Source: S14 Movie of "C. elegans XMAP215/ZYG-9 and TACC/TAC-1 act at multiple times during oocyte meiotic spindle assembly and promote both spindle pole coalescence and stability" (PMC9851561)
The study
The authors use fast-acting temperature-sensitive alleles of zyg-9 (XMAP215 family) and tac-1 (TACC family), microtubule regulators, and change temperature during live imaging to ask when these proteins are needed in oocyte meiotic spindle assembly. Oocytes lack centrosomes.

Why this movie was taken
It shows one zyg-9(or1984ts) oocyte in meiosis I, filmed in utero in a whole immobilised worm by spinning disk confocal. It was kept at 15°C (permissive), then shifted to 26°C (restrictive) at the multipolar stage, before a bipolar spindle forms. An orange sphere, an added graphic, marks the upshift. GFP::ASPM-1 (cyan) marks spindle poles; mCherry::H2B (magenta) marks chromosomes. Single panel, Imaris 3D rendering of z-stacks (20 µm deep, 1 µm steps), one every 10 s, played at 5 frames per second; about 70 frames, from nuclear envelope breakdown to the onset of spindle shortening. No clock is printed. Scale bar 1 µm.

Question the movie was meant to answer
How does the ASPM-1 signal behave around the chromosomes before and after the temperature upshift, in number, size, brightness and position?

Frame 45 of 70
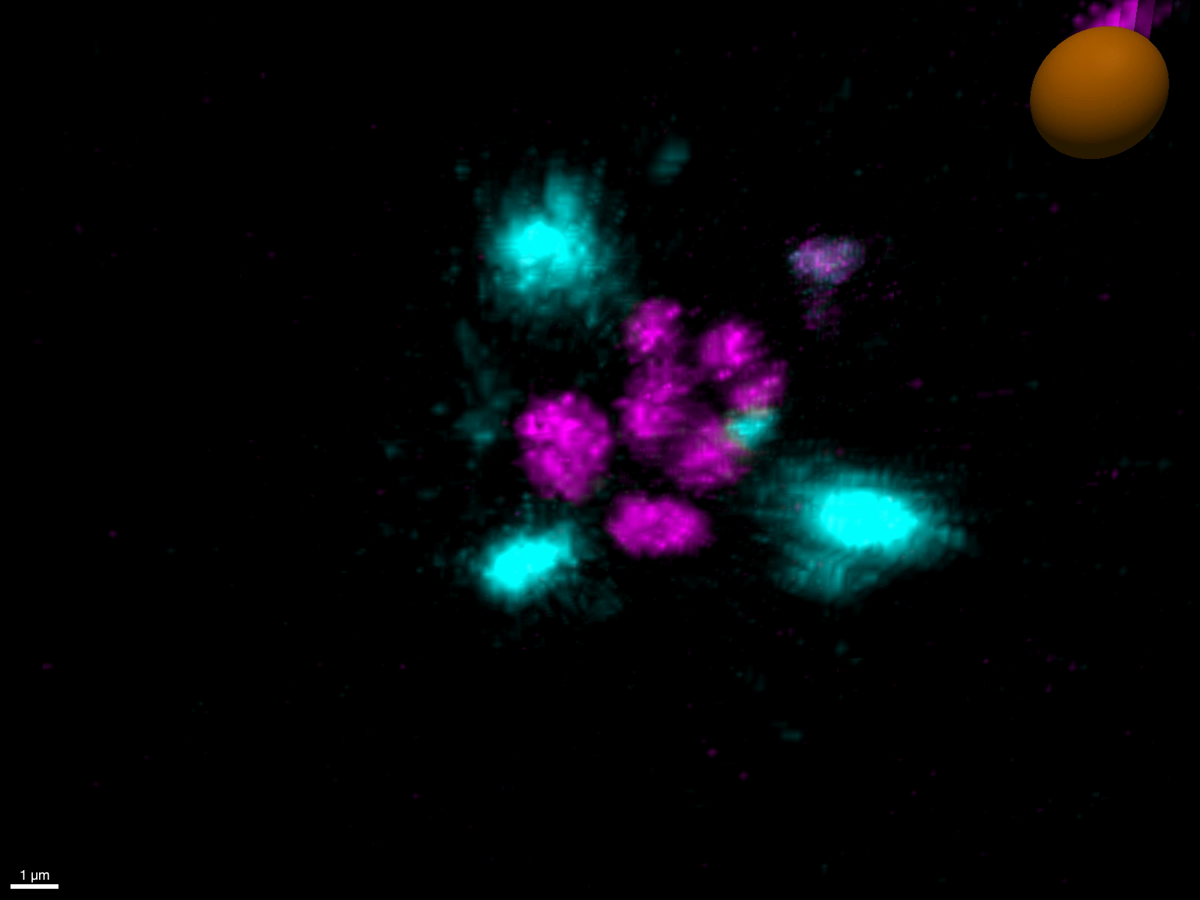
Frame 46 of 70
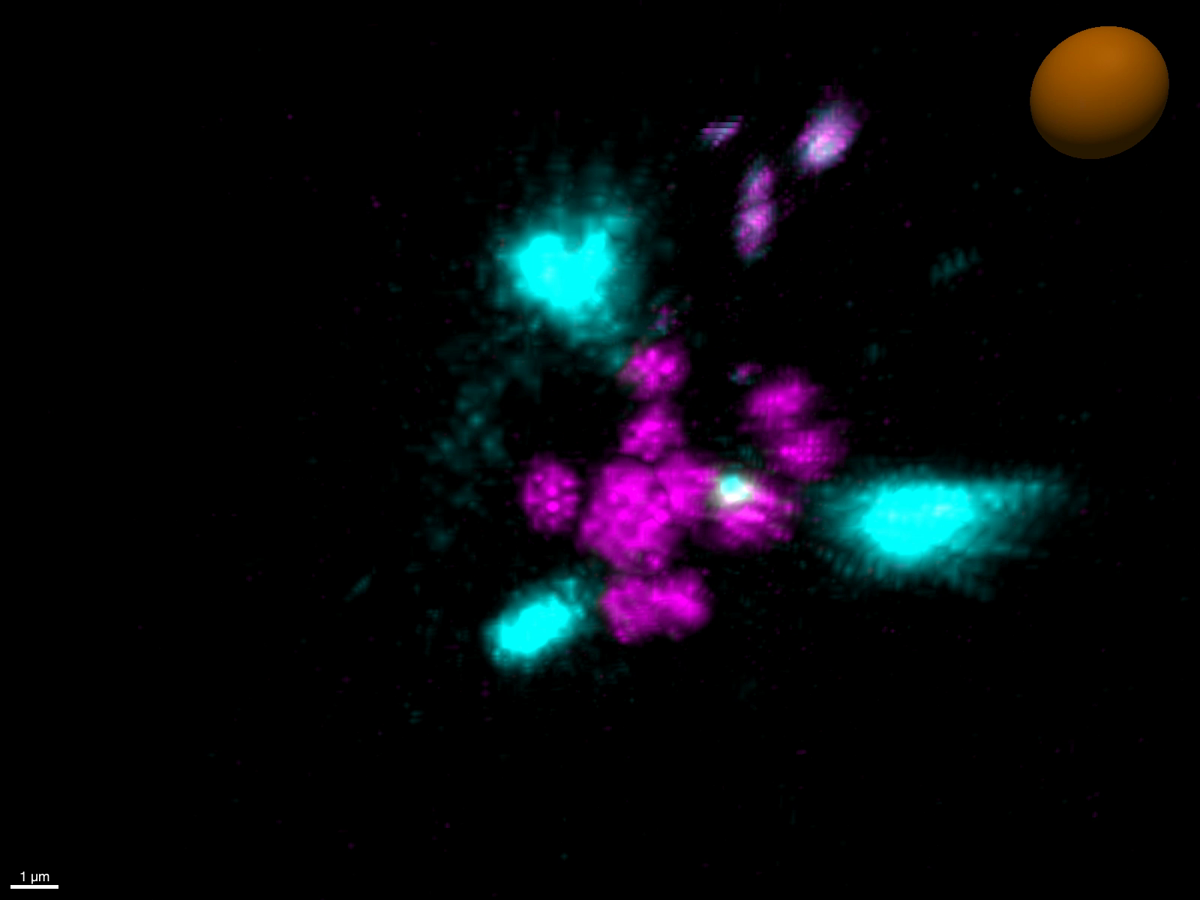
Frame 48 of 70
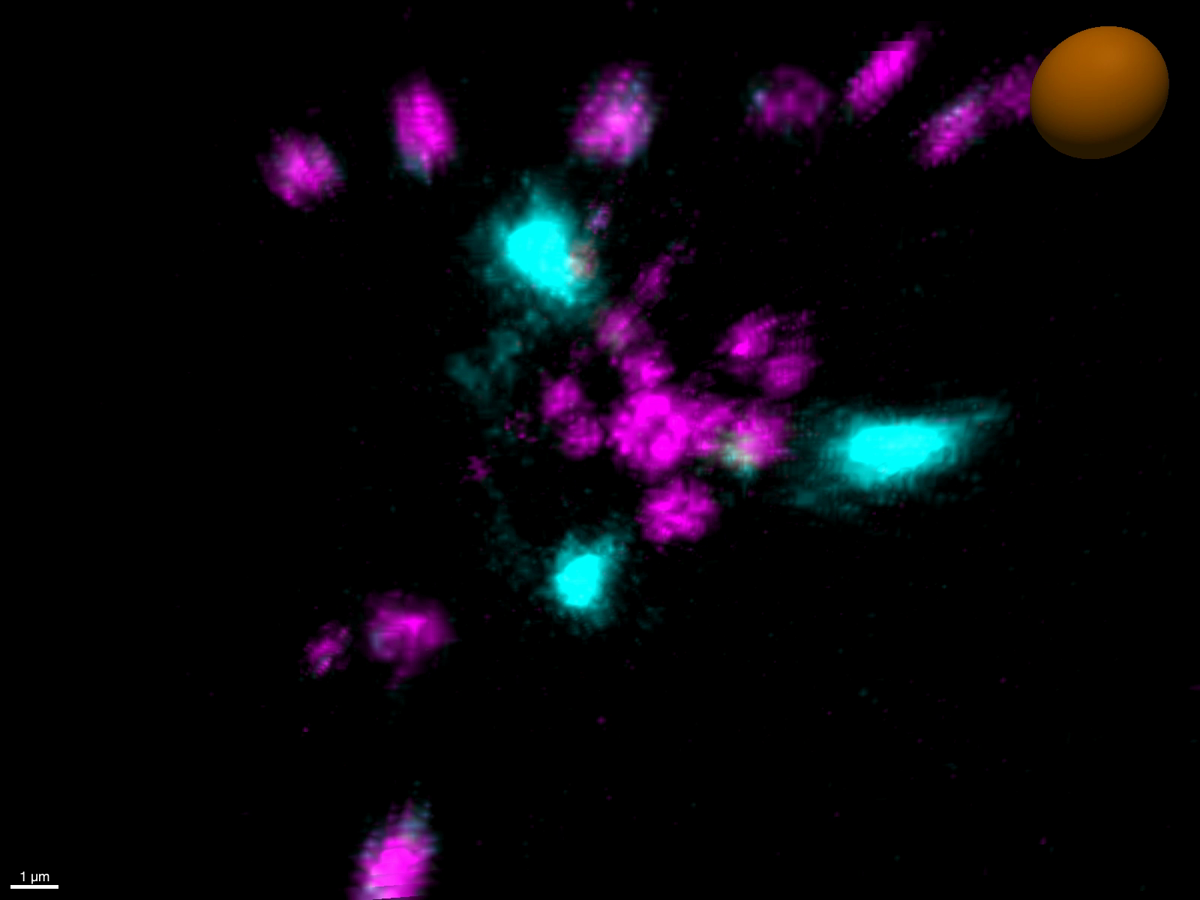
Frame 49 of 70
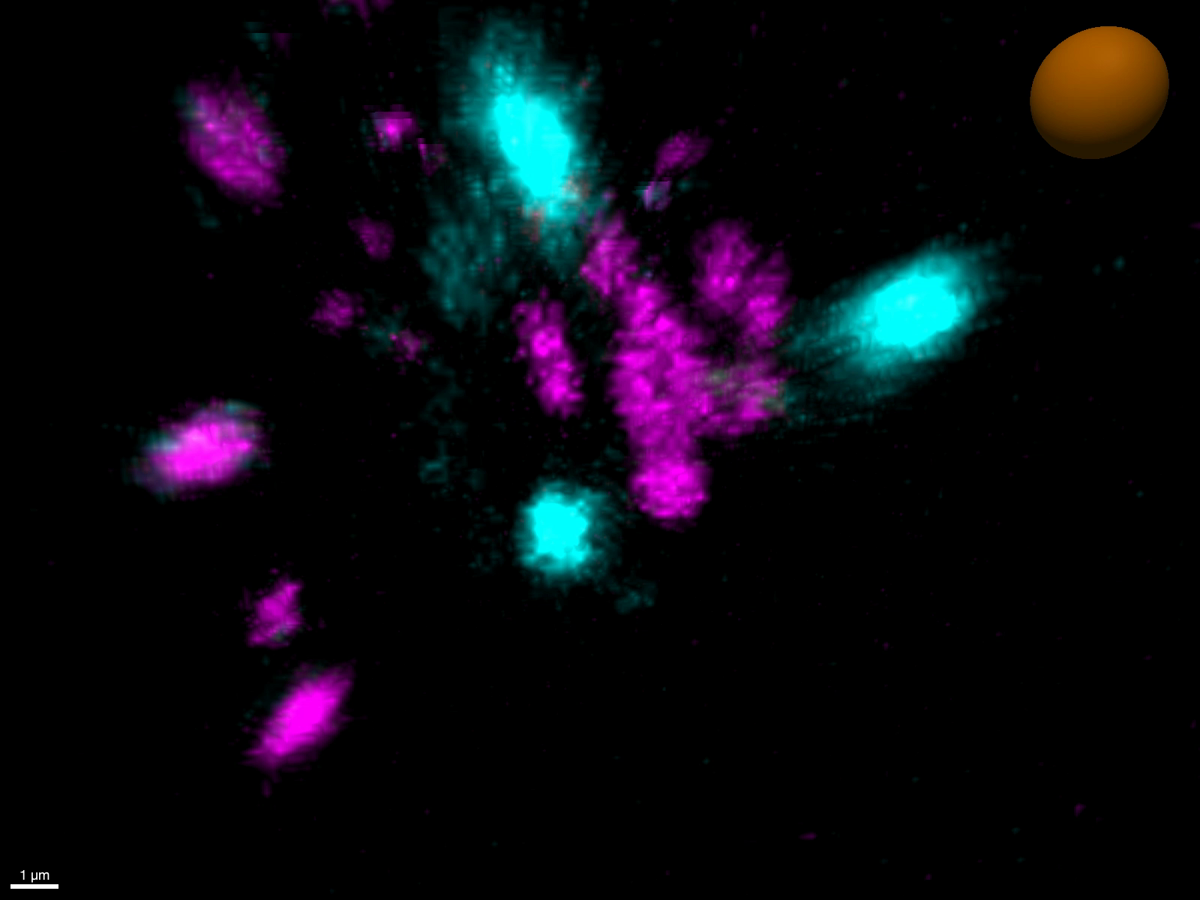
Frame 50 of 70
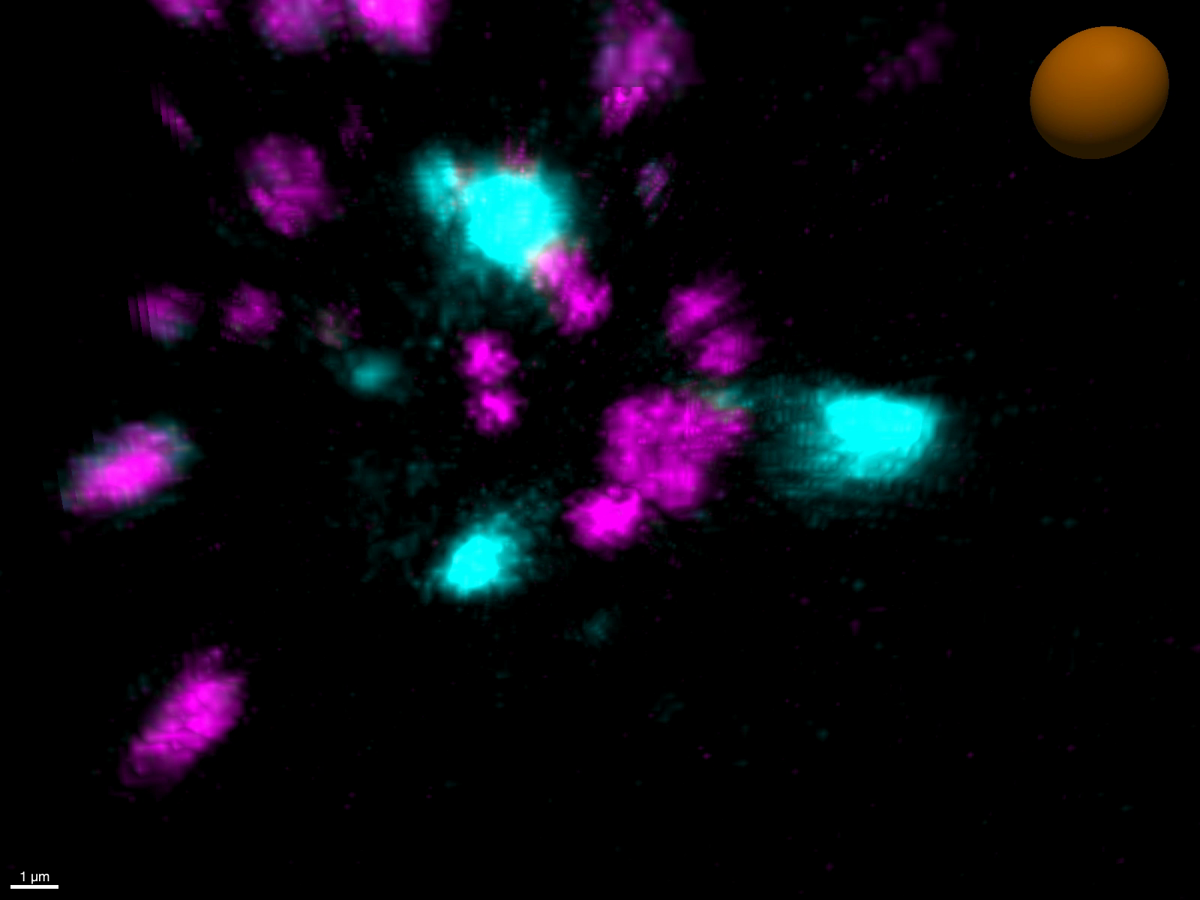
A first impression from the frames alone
Nearly all net ASPM-1 growth goes to one pole, without visible depletion of the others. Seen: my earlier rough area estimates for the upper pole rise from about 3 µm² to 12-13 µm² by frame 58 and then level off, while the third pole stays near 4-5 and the smallest near 2-3 µm². The gain is therefore more than a transfer from visible rival poles. Shared depth movement should change all poles together, so it does not readily explain selective growth. Inference: one pole may nucleate or capture new minus ends by positive feedback, drawing on a diffuse pool. Unequal poles also occur transiently in the control, so the unusual feature may be failure to even out.

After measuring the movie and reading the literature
Uneven spindle poles, but sudden growth partly display
In this one mutant worm egg, one of three spindle poles ends up clearly the biggest, but the film's sudden doubling of that pole is partly a display effect, and lopsided poles also occurred in one normal egg and two other mutant eggs.

What cannot be settled comes first. The claim that one pole gains new ASPM-1 from a diffuse pool needs unsaturated 3D intensities per pole and a tubulin or gamma-tubulin channel. Neither exists here; over half the pole pixels are saturated late in the movie.

In this single zyg-9 oocyte the upper pole does end largest. From frame 58 it covers about 15 µm², against 5-6 and 2.5 for the others, and late on bivalents near all poles are of similar drawn size, so that inequality is not just magnification.

The course of growth is less secure. The upper pole reads 7.5, 11.8, 10.8, 5.7, 7.5, 15.2 µm² over frames 53-58, then stops. Its ratio to the others jumps 2.8-fold in one 10-s step, as the lower pole shrinks and background nuclei leave the view. The bivalent beside the upper pole enlarges at the same step, but only 1.2-1.4-fold against 2.0-fold for the pole. So magnification explains part; clipping at the stack edge, saturation, fusion or real growth could supply the rest.

Scaling each pole to nearby bivalents gives corrected upper/lower ratios of 1.6, 2.5 and 2.9 for frames 54-57, 58-63 and 64-70, from only 2-3 bivalents on the upper side. This goes against a purely artefactual reading. It also goes against the first reader: the upper pole rises about 1.3-fold while the lower falls by about a quarter, so absence of depletion is not shown. The lower pole had grown first, when two foci joined at frames 40-42.

The paper's Fig 4H shows the same oocyte. Its 540 s panel, which I match to frame 58, has by eye an upper/lower ratio of about 1.3-1.4, not 2.6. It is saturated too.

A dominant pole appears in 3 of 4 other movies: a control upshift, which evens out, a tac-1 upshift and a zyg-9 downshift, which do not. It is weak in a control downshift. Dominance alone therefore does not depend on loss of ZYG-9.

The paper reports faster average growth of foci, pooled over poles and to 180 s (Fig 4M,N); S6 and S7 show unequal poles. The nearest other paper opened, PMC9757581, reports splitting and multiple poles, not selective growth. What remains is one oocyte with persistent inequality. Cause is untested.

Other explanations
1. Positive-feedback nucleation or capture at one pole from a diffuse pool (about 12%). For: inequality survives and grows after correction; C does not grow. Against: steplike raw course, plateau after 58, B grew first, B falls when corrected. No tubulin or diffuse-pool measurement.
2. Fusion of nearby foci into A (about 30% as a contributor). For: lobes on A at 50 and 58, faint foci near A at 49; B formed by joining foci. Against: no large focus seen joining at 57-58.
3. Transfer from B to A (about 10%). For: B falls as A jumps and stays lower over local bivalents, 3.8 to 2.3 to 2.8. Against: raw B recovers to 5.7 while A is unchanged.
4. A clipped by the stack edge in 48-57, whole again at 58 (about 25% as a contributor). For: background nuclei change at that frame; would explain the part of the step magnification leaves. Not testable without stacks.
5. Saturation bloom: near-certain contributor, size unknown.
Rivals 2-5 can act together with the best explanation.

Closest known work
PMC9851561 (opened, source): same oocyte; average foci growth, not inequality. This is the nearest.
PMC9757581 (opened): the nearest other paper. ZYG-9 depletion gives multiple ASPM-1 poles and splitting, and it cites the source's larger foci; no selective growth of one pole in the passages read.
PMC7328010 (opened): ASPM-1 foci coalescing and the ZYG-9 requirement; no per-pole growth in passages read.
PMC4501430 (abstract only): mouse oocyte MTOCs fragment and regroup into two equal poles; different organism and structures.
Left as new: only that, in this oocyte, growth is unequal among three poles and the inequality lasts to the last frame.

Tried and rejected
My first reading, that the late growth is mostly a rendering artefact, was too strong: with bivalent correction the inequality survives (corrected A/B 1.6, 2.5, 2.9), so it was narrowed. Four thresholds and summed green show the same raw step. Background nuclei against A/(B+C): rho -0.42, p 0.03 overall, but +0.36, p 0.31 within 48-57, so depth does not explain fluctuation inside that block. Automatic bivalent normalisation failed in 48-53 (fragments or nothing), so there is no corrected value there, and 45-47 is unreliable. Figure ratios are by eye. S15 frame 65 (27 µm²) discarded as merged and motion-smeared.

